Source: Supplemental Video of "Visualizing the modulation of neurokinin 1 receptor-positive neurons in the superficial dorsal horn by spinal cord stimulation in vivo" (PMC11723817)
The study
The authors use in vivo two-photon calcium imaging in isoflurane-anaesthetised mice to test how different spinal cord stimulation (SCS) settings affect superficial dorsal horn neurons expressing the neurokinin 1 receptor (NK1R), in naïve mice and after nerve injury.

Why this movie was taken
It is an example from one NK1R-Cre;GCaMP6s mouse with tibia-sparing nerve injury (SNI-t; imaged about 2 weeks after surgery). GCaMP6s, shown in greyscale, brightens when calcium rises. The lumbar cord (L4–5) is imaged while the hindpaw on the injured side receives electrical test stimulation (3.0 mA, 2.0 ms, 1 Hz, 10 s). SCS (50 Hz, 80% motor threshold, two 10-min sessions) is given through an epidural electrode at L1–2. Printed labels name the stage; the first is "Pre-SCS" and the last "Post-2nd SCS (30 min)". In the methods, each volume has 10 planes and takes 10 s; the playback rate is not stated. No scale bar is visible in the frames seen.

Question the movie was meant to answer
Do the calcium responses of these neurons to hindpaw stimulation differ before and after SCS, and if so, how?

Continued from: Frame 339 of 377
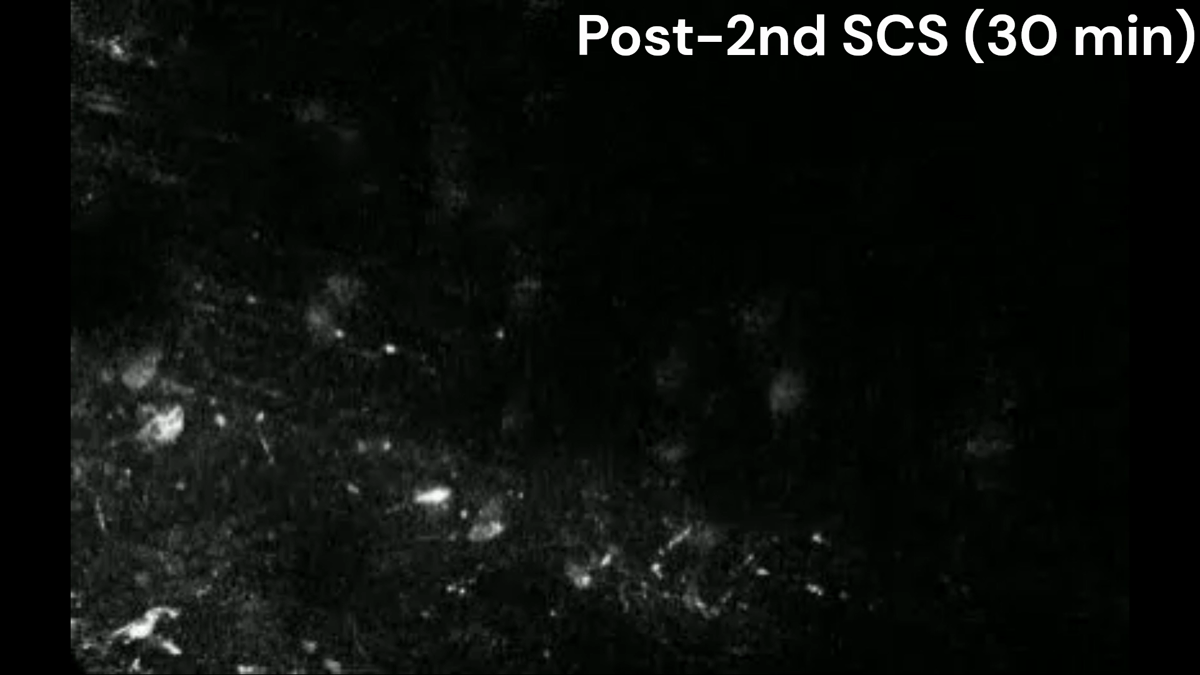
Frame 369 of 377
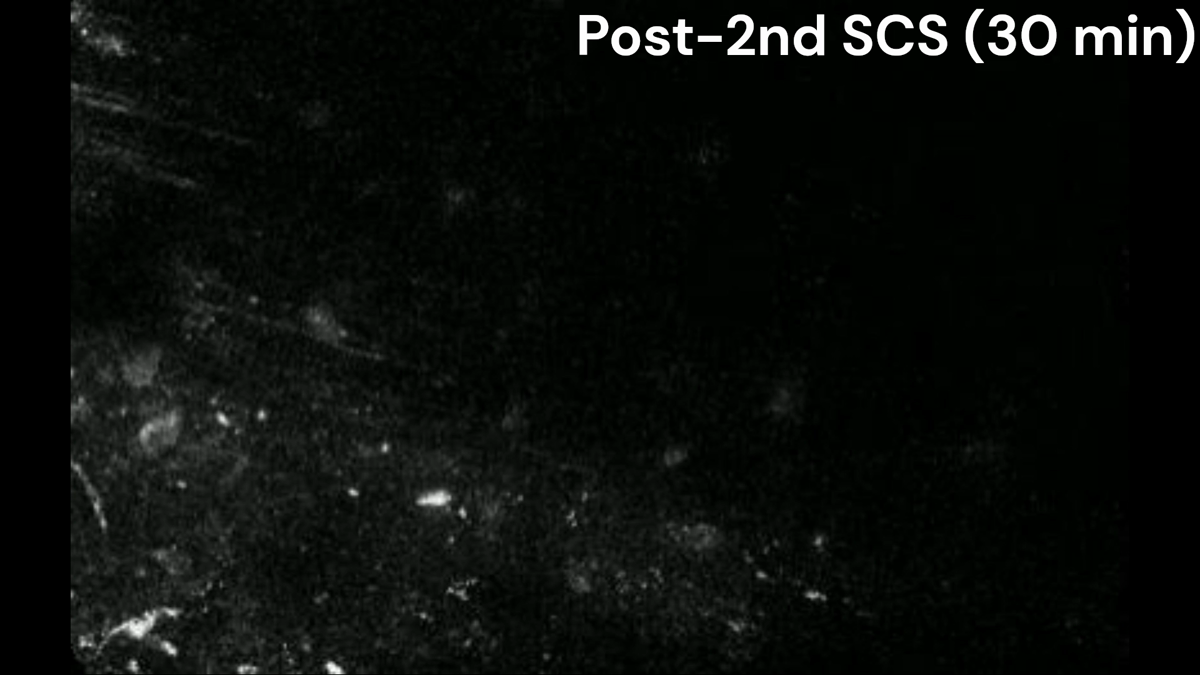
The NK1R neurons settle toward rest after the last paw shocks, probably as pumps and exchangers remove residual calcium. The neighbour of the band's small soma, which brightened late, and the dendrite fragments farther along fade in the first step and do not return, so any afterdischarge there was brief. The two rounded somata stay bright longer, then dim sharply and only partly reappear, the lower one now as a crescent around a dark interior.

Sampled depth still varies: that lower soma alternates between spindle and mottled forms with no shocks marked, so it is the band spindle cell cut at different depths, and such exchange does not need paw-evoked movement. The irregular edge structure also vanishes and returns. The final view resembles the one just after the shocks, yet most responders are dimmer, which favours real calcium decline. The small soma remains bright, weakening my slow-clearance reading and favouring strong expression or high resting calcium. NK1R neurons thus remain able to activate and recover 30 minutes after SCS. The evoked brightening is smaller than before SCS on the display, but the repositioned field and single trials leave the cause open.

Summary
NK1R neurons of the superficial dorsal horn receive nociceptive input. In other work, afferent glutamate depolarises them, opening NMDA receptors and voltage-gated channels, while substance P adds slower Gq signalling. SCS was conceived as Aβ-driven inhibition; tonic SCS appears to use GABA, but projection-neuron effects also point beyond this simple gate (review, PMC12240645).

The movie strings together five recordings of ten images, probably one 10-s volume each. In every recording three quiet images are followed by activation in the fourth and fifth and decline from the sixth (frames 24–39, 99–114, 174–189, 249–264, 324–339). This fixed order ties the brightening to the paw shocks; their label simply comes on one to eight frames late. Many cells respond in more than one trial, including the first spindle cell and a pair of somata.

The abrupt changes at 151 and 301 are switches to new recordings: the field turns by about 7° at the first and shifts sideways at the second. Fibres and cell profiles also swap between resting images, so sampled depth wanders.

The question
The movie answers this partly. Responses to paw shocks persist at every stage, so SCS did not abolish them in this animal.

On the display they become smaller. The share of tissue brighter than at rest peaks at about 32% before SCS, 19% after the first session, and 11%, 8% and 7% at 0, 15 and 30 minutes after the second. Matched sites brighten on average to about 0.7 of the pre-SCS rise after the first session and 0.5–0.6 later. The first comparison is the cleanest, because field position and resting brightness are almost unchanged. The later ones also include a turned, differently sampled field. Cells vary: the first spindle cell weakens, while the ring-like soma and the band spindle cell respond clearly after the second session. Relative to their own resting brightness, the decline is less regular.

This fits suppression by SCS, but one trial per stage, saturated somata, unknown depth and no repeated-shock control without SCS prevent assigning the cause. Timing does not differ visibly; the apparent early decline at 15 minutes comes from a late label. Motion-corrected ΔF/F from matched cells, with a sham control, is needed.

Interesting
Late responders: some somata brighten in the decline image while others dim (189, 339), and one at 15 minutes rises only afterwards and stays bright to the end of its recording (279–300). This could be afterdischarge, slow substance P signalling or spontaneous activity. Confidence is low to moderate, because depth also changes. An NK1R antagonist, with faster single-plane imaging and a structural red marker, would test it.

A soma that dims during shocks: in all three trials after the second SCS, a rounded soma fades during the shocks and then returns brighter than before. Paw-evoked inhibition with rebound is possible. However, nearby fibres and the band spindle cell change profile too, so local movement in depth is as likely. Persistent bright puncta are lost no more often during shocks than at rest, which argues against the whole cord moving with each stimulus. A calcium-insensitive fluorophore, with and without muscle paralysis or GABA and glycine blockers, would separate these.

Persistently bright soma: the band's brightest cell looks smooth and filled during shocks (185, 266), whereas a neighbour is ring-like, suggesting nuclear exclusion there. The bright cell still responds, so it is not simply inert; it may have high expression, high resting calcium, stress after injury, or be cut off-centre. I am confident of the contrast, not its cause. Lifetime calcium imaging and post hoc nuclear and injury-marker staining could separate these.

